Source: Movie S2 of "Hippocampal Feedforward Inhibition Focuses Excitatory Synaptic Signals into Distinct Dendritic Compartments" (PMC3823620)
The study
The authors fill single CA1 pyramidal cells in acute mouse brain slices (GAD67-GFP knock-in, P21 to P32) with a voltage-sensitive dye, remove the pipette, stimulate Schaffer collaterals electrically, and ask how feedforward inhibition affects membrane potential in different dendrites.

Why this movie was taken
It animates the comparison of apical and basal dendrites of one cell; no drug is mentioned. Dye: JPW-1114. Top left: cell reconstruction, with boxes marking the apical (dark red) and basal (black) imaged fields; scale bar 100 µm. Top right: optical traces in matching colours, with a stimulus tick (about 40 ms, read from the trace) and dashed lines at 20 and 100 ms; scale 0.2 %, 50 ms. Bottom: apical (left) and basal (right) fields, each about 125 µm wide, resting image in grey, ΔF/F in colour (red positive, taken as depolarization; blue negative, hyperpolarization). The colour ranges differ slightly (+1 or +0.9 to -1.4 %). Printed clock 20 to 100 ms; camera 500 Hz, so video frames probably repeat or interpolate time points (unsure). Recordings are trial averages.

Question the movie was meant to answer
How does membrane potential change over time in apical and basal dendrites after the stimulus, and do the two regions respond alike?

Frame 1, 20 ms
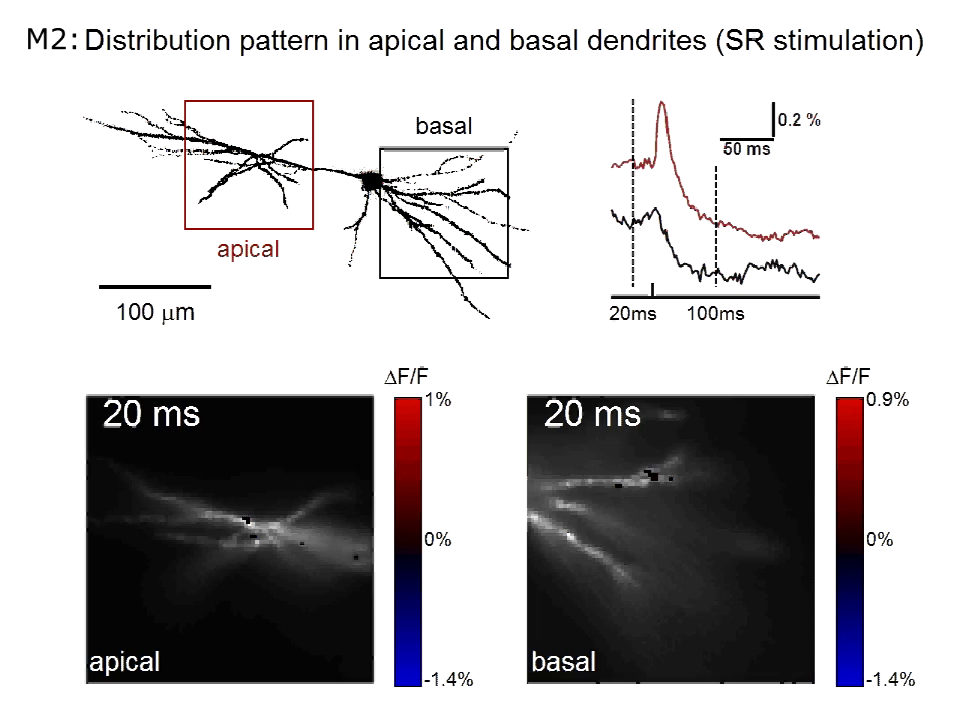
This CA1 pyramidal cell receives Schaffer collateral input from CA3 mainly on its apical dendrites in stratum radiatum, while its basal dendrites fan into stratum oriens on the other side of the soma. The imaged apical field covers the trunk and its oblique branches, and the basal field covers several branches leaving the soma. JPW-1114 sits in the membrane of this one cell, so its fluorescence follows local voltage, although ΔF/F here is not calibrated in millivolts.

From other work, Schaffer axons release glutamate onto pyramidal dendrites and also onto local interneurons. The interneurons then release GABA onto the pyramidal cell a few milliseconds later, so excitation has only a brief window before inhibition curtails it. Because different interneurons target the soma, apical or basal dendrites, a single radiatum stimulus could drive the two arbors differently, and that is what the experiment tests.

At 20 ms the cell is at rest, about 20 ms before the stimulus. The resting dye signal outlines the branches in both fields, with no sustained depolarization or hyperpolarization along them; the few dark pixels are probably near-zero noise. Both traces are roughly flat around this time, giving the baseline against which each arbor's response will be judged.

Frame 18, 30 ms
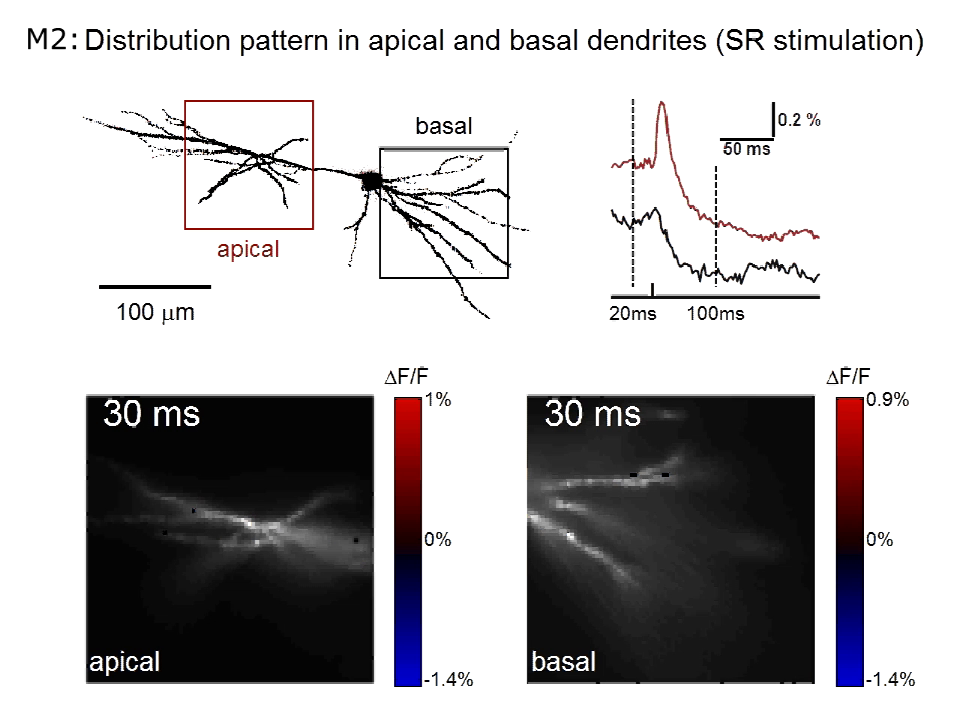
The pyramidal cell is still at rest, with the stimulus about 10 ms away, and neither arbor changes its voltage detectably between 20 and 30 ms. The few near-zero pixels on the upper basal branch vanish by 24 ms and a couple return by 30 ms, while those on the apical branches shift position. A real synaptic potential would spread along a continuous stretch of dendrite, so this supports the earlier reading of noise.

The quiet does not mean the synapses are silent. Spontaneous excitatory and inhibitory events probably continue, but averaging trials aligned to the stimulus would cancel most of them, leaving the resting level set largely by potassium and leak conductances.

The basal trace appears to wander slightly upward before the stimulus tick, so a small basal rise near stimulation could be partly baseline fluctuation and should not be assumed to be an EPSP.

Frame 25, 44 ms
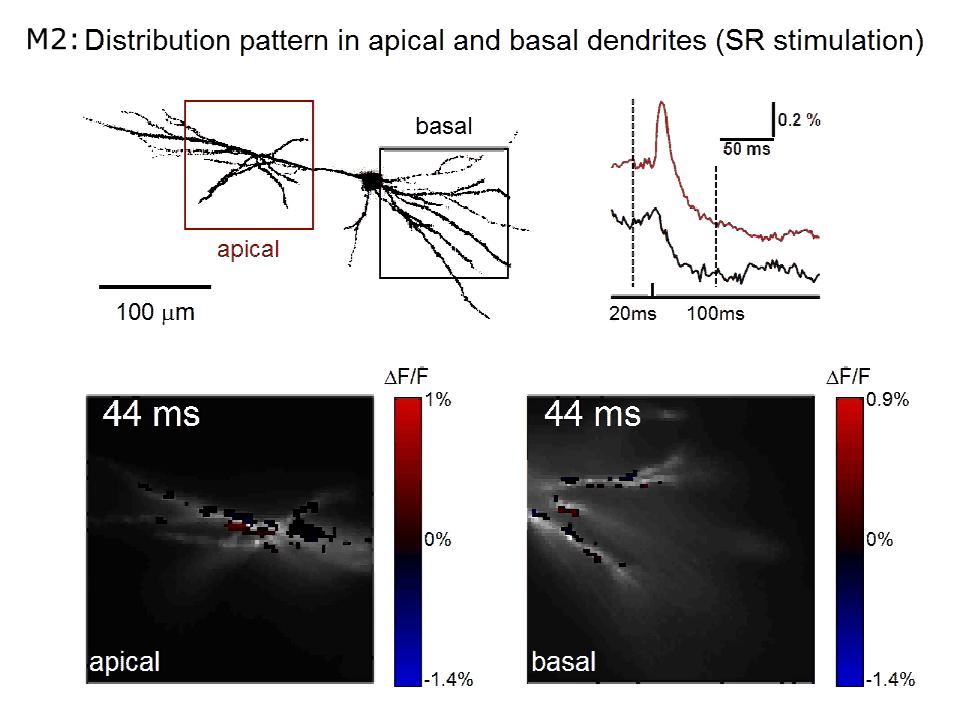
The Schaffer volley has just released glutamate onto the apical dendrites, and AMPA receptors are probably driving the EPSP. The apical trace leaves baseline within about 2 ms of the stimulus and is already near its peak at 44 ms, a delay that suits axonal conduction plus one synapse. The map lags behind it, with only a short stretch just beyond the main branch point positive.

The maps do not establish where the EPSP begins. Near-zero pixels were multiplying from 32 ms, before the stimulus. At 42 ms they join into a long, faintly negative run along one edge of the apical branch and trunk, while the first positive stretch at 44 ms lies on the opposite edge. One dendrite could not hold opposite voltages across its width, so a very small shift of the dendrite probably contributes.

The basal branches show the same pairing from 42 ms, positive on one edge and negative on the other. These pixels are therefore weak evidence for either a basal EPSP or depolarization arriving through the soma. The basal trace stands only slightly above baseline, continuing a rise that began before the stimulus. The negative runs follow edges rather than filling branches, so inhibition is not yet clear in either map.

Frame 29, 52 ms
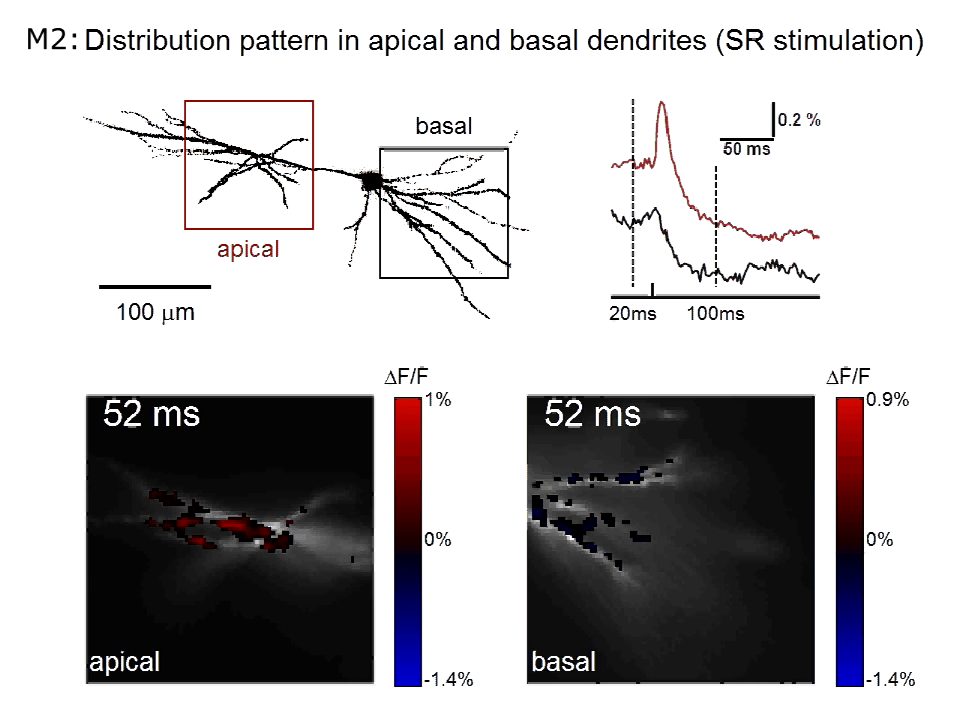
The apical EPSP peaks and decays, while the basal arbor moves toward hyperpolarization. By 46 ms, depolarization forms a coherent band from the main branch point into branches farther from the soma. It is most extensive at 48 to 50 ms, while the trunk on the soma side stays almost free of it. The trace peaks at 46 to 49 ms, about 0.35 % above rest, and by 52 ms has lost roughly 40 % of that. AMPA current is probably waning while charge flows away along the dendrite and GABA conductance shunts what remains.

Basal voltage turns downward while the apical EPSP is still near its peak. The basal trace starts falling about 4 ms after the stimulus and is clearly below baseline by 48 ms. By 52 ms, weak negative signals occupy several basal branches, though still mostly along one edge, so slight movement may add to them. The lack of a large basal depolarization argues against strong spread through the soma and against a somatic spike on most trials.

Feedforward inhibition could act this early. The electrical pulse may also excite interneuron axons directly, because radiatum stimulation evokes inhibitory currents even when AMPA receptors are blocked (PMC2814005). The recording cannot separate the two routes or identify the interneuron.

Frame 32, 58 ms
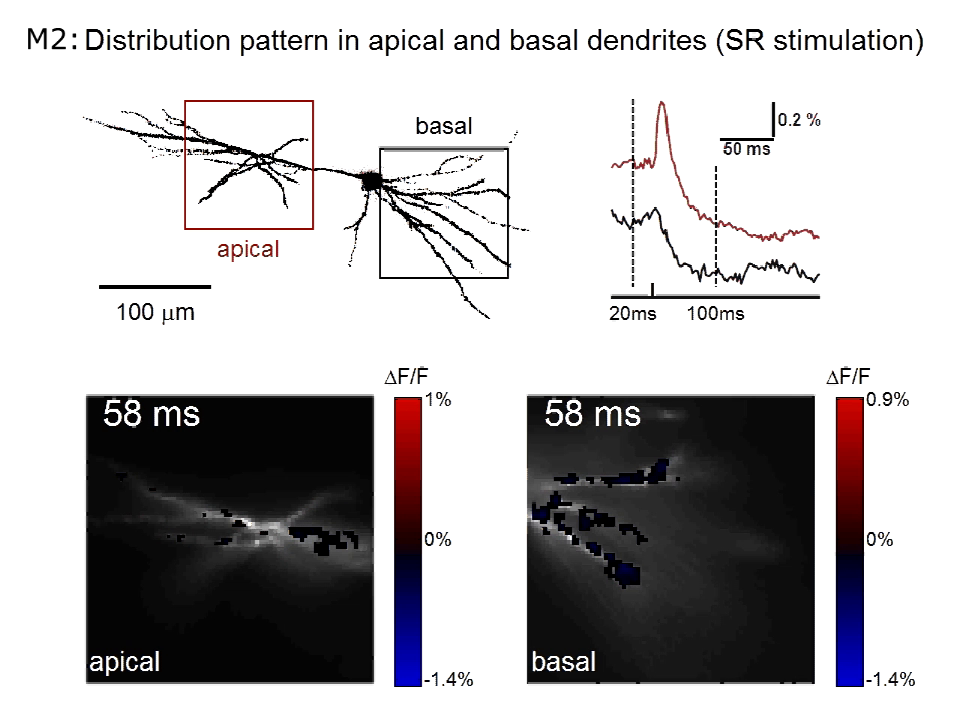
The apical EPSP collapses, and inhibition now dominates both arbors. Depolarization retreats to the main branch point and nearby branches by 54 ms, survives in small spots at 56 ms, and is gone by 58 ms, when the apical trace is back near baseline. Falling from peak to baseline in about 10 ms is faster than a CA1 cell's passive membrane usually allows (time constants often 15 to 30 ms), so GABA-A conductance is probably cutting the EPSP short. In another cell from the same study, the GABA-A blocker bicuculline turns a similarly brief apical EPSP into one that takes about 80 ms after the stimulus to return to rest.

The trunk on the soma side, which never joined the strong depolarization, takes on near-zero to faintly negative signal from 56 ms. Hyperpolarization may be entering from the soma, though inhibition on the trunk itself could do the same.

Basal hyperpolarization covers more of the branches, and a negative patch persists from 54 to 58 ms at the outer end of one mapped branch. That patch lies only about 50 to 60 µm from the soma. It is therefore near the usual border between proximal dendrite reached by basket cells and the more distal dendrite reached by bistratified cells (modelled at about 50 µm in PMC4633480), and it does not favour either. Passive spread and uneven dye signal also remain possible.

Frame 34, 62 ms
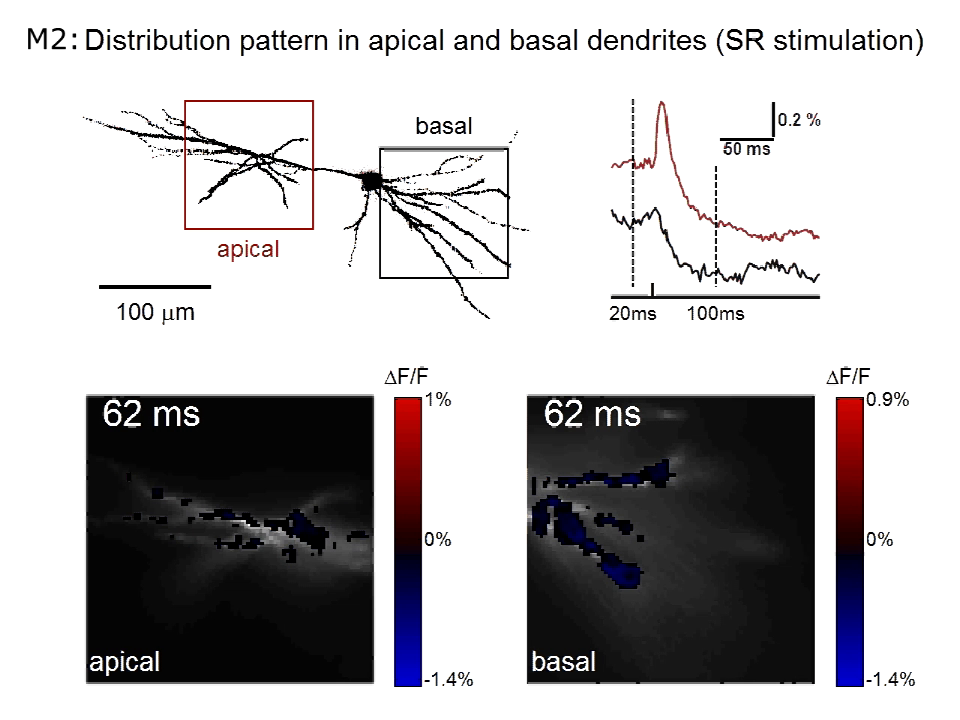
The pyramidal cell moves from ending its apical EPSP to an IPSP below rest, with the basal arbor still ahead. Basal hyperpolarization is patchy at 60 ms, but by 62 ms it runs nearly unbroken from near the soma to the persistent outer patch on one branch and remains on the upper branch. The apical dendrite turns clearly negative only at 62 ms, on the trunk just soma-side of the branch point, with scattered near-zero pixels on farther branches. The apical trace has now crossed its baseline.

Shunting alone could return voltage only to rest, so this undershoot implies a hyperpolarizing current. About 22 ms after the stimulus, that is probably chloride entering through GABA-A receptors. The GABA-B potassium current would usually not have begun, since its onset in CA1 pyramidal cells averages about 50 ms (PMC4369648).

The apical undershoot starts next to the region that held the EPSP rather than inside it, as if inhibition shows first where there is least excitation to overcome. The study's bicuculline cell, before the drug, also turns negative first on the soma side of its EPSP. In the cell here the signal is stronger by the branch point than at the trunk's soma end, which weakens my suggestion of entry from the soma, although uneven dye signal leaves both possible.

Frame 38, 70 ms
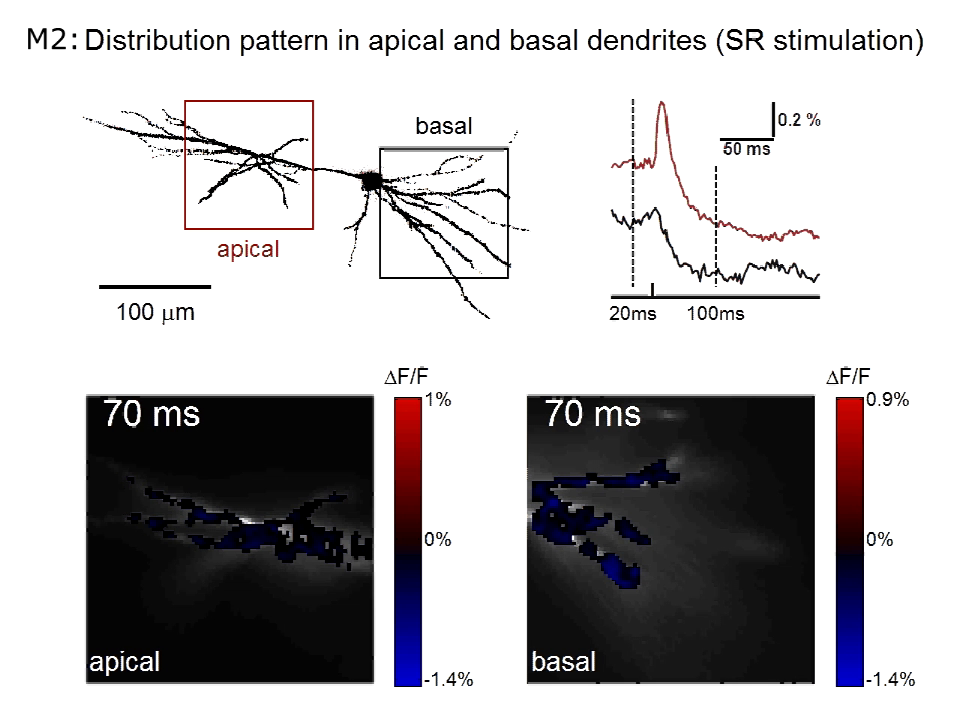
The IPSP now spreads through the apical dendrite while the basal arbor holds most of its hyperpolarization. Apical hyperpolarization extends from beside the branch point: by 64 to 66 ms it covers more of the branches farther from the soma, by 68 ms it deepens at the branch point, and by 70 ms it covers more than half of the trunk toward the soma and much of a side branch. Passive spread across this short distance should take only a few milliseconds, so the gradual filling probably shows GABA-driven hyperpolarization growing past the detection level rather than a travelling wave.

The trunk's soma end fills late, further weakening the case for entry from the soma, although noise could delay detection there.

Basal hyperpolarization joins the branches near the soma by 64 ms and stays strongest at the outer patch. Gaps opening beside that patch are probably noise, since adjoining membrane could not recover alone. The basal trace levels off from about 65 ms, near 0.26 % below baseline, while the apical trace still falls through about 0.18 %. The arbors share inhibition but differ in timing, perhaps because the apical IPSP must first overcome the EPSP.

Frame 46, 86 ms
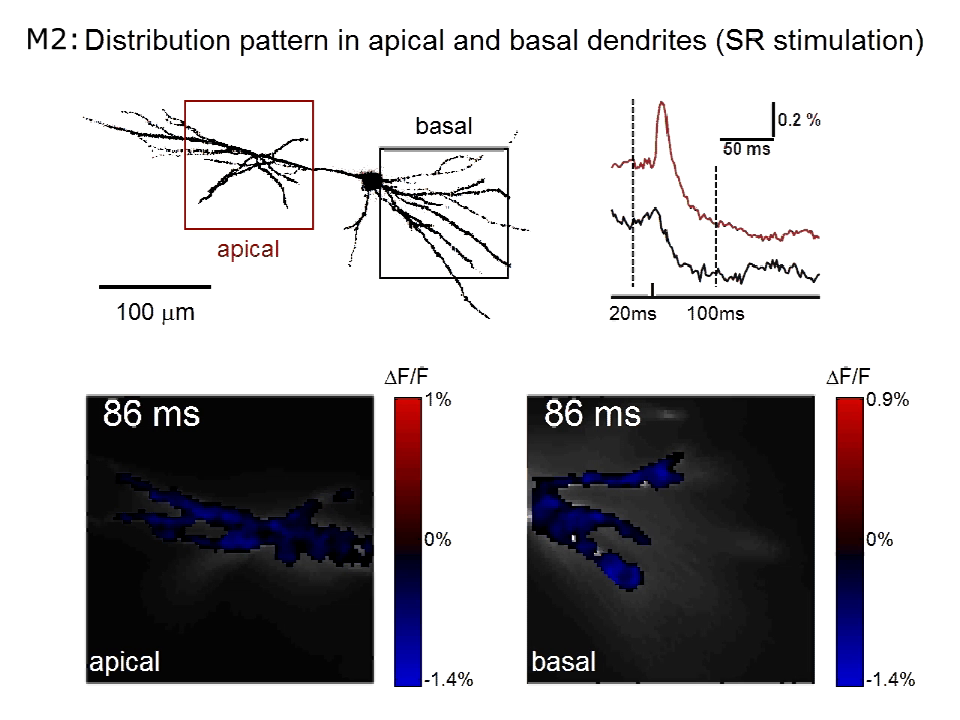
The IPSP deepens in both arbors. Apical hyperpolarization is patchy until about 80 ms, then strengthens and by 86 ms runs almost unbroken through the branch point and along the branches farther from the soma. The apical trace falls from about 0.18 to 0.3 % below rest over this interval. Basal branches deepen too, near the soma as well as at the outer patch, although their averaged trace falls only slightly and is close to a plateau. Gaps beside the outer patch close around 80 to 84 ms and partly reopen, supporting the noise reading.

The trunk's soma end stays weakly negative while the branch point and the branches just beyond it become strongest. This favours inhibition onto the apical dendrites over simple spread from the soma, although unresponsive dye inside the thicker trunk could also dilute its signal.

At 46 ms after the stimulus, slow GABA-A current probably still drives the apical fall. Schaffer stimulation is known to evoke slowly decaying GABA-A currents in these cells (PMC2814005), and in the bicuculline-treated cell of the same study the hyperpolarization is absent at this time. GABA-B current usually starts about 50 ms after a stimulus (PMC4369648), so it should add little yet. Such inhibition would make firing to another input less likely.

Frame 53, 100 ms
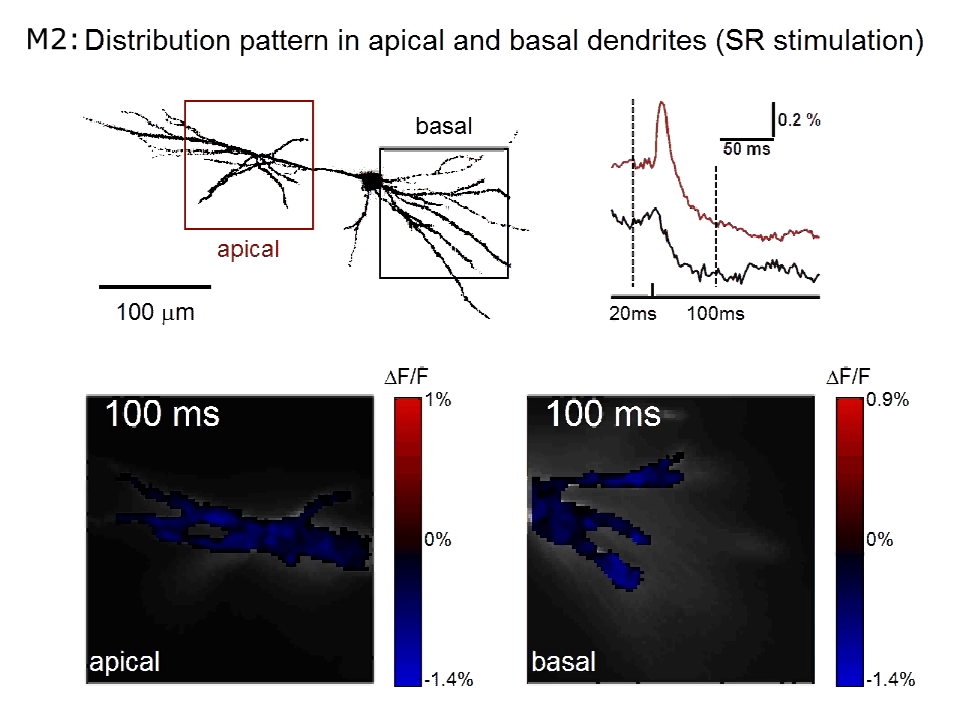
The pyramidal cell now holds continuous hyperpolarization across both mapped arbors, 60 ms after the stimulus, but not at equal strength. The apical dendrite is still deepening slowly: the trunk's soma end, faint at 88 to 90 ms, becomes continuously negative by 100 ms, and the side branch joins it without gaps. Both remain weaker than the branch point and the branches beyond it. Basal branches stay near their plateau, deepest at the outer patch, and the changing patches near the soma are no larger than noise.

The even coverage weakens my earlier argument that the trunk's faint signal favoured local apical inhibition, because a sustained IPSP could spread along these dendrites wherever it began. The trunk's lower amplitude could still be real or come from its dye and focus.

GABA-A current probably carries most of this IPSP. In the same study's other cell, bicuculline leaves the apical dendrite above rest at this time, where it had been strongly hyperpolarized before. A GABA-B potassium current could now be starting to add to it.

The two arbors therefore respond differently at first, with a clear EPSP only in the apical field and earlier hyperpolarization in the basal field, and by 100 ms both lie about 0.3 % below rest. The map cannot tell basal inhibitory synapses from inhibition spreading through the soma.

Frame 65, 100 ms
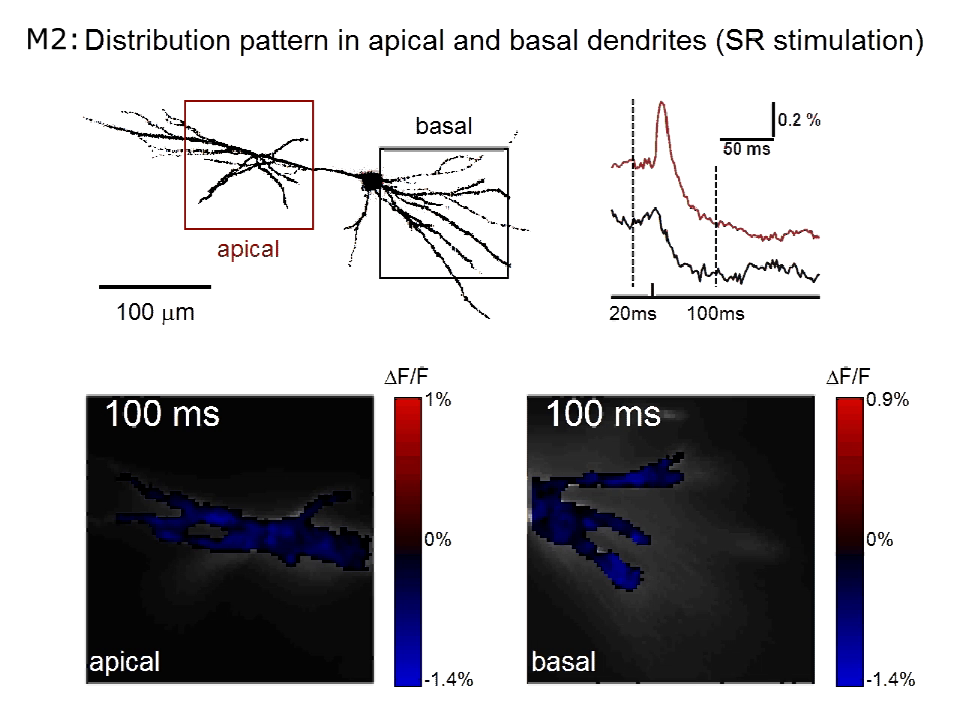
The cell shows no new voltage change here: the clock stays at 100 ms and both maps hold the same pattern, so this is one moment of the IPSP held on screen, not evidence of a stable plateau.

The traces show what the maps leave out. Apical hyperpolarization deepens until roughly 150 to 160 ms, to about 0.42 % below baseline. The basal arbor recovers slightly at about 125 to 130 ms, from near 0.34 to 0.26 % below baseline, stays there until roughly 180 ms, then sinks again, and neither returns to baseline by about 200 ms. The voltages of the two arbors thus match roughly at 100 ms but may diverge afterward.

The same study's other cell suggests what sustains this. There bicuculline removes most of the apical hyperpolarization out to 200 ms, leaving only about a sixth, so GABA-A current probably carries most of the long IPSP. A smaller GABA-B current, drift or dye bleaching could supply the rest. The slight basal rise could reflect GABA-A current fading sooner there, but it is only two to three times the trace's fluctuations.

The answer this movie supports is therefore a brief EPSP seen clearly only in apical dendrites, followed by long-lasting inhibition in both arbors.

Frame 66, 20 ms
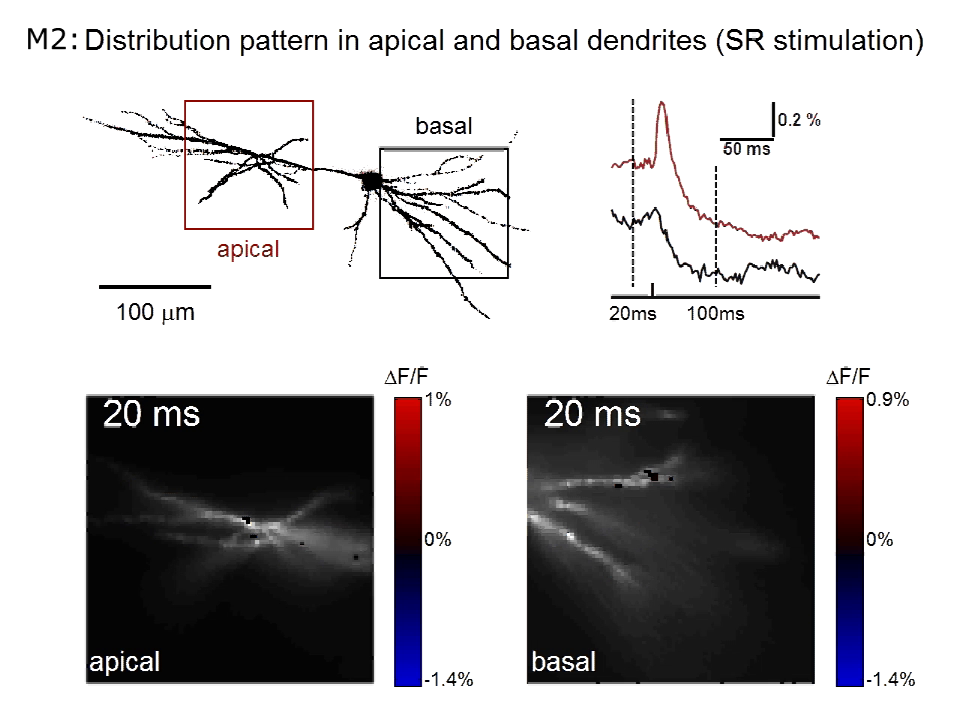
The pyramidal cell has not recovered from its IPSP: the clock jumps from 100 back to 20 ms, so the movie has restarted and shows the same pre-stimulus rest again. Real recovery lies outside the recording, since both traces are still below baseline at about 200 ms. A slow return would be expected, because Schaffer stimulation evokes slowly decaying GABA-A currents in CA1 cells (PMC2814005), and any GABA-B current would decay with a time constant near 190 ms (PMC4369648). A replay of the same averaged trials also cannot count as a second, confirming response.

Seeing rest directly against the IPSP makes the contrast plain: scattered near-zero pixels give way to hyperpolarization along nearly all the dendrite that is mapped.

The resting image also shows the trunk's soma end as a broad haze beside sharper branches, so it probably lies out of focus. Mixed, blurred light could explain its faint, late signal, further weakening my use of that delay to locate the inhibitory synapses.

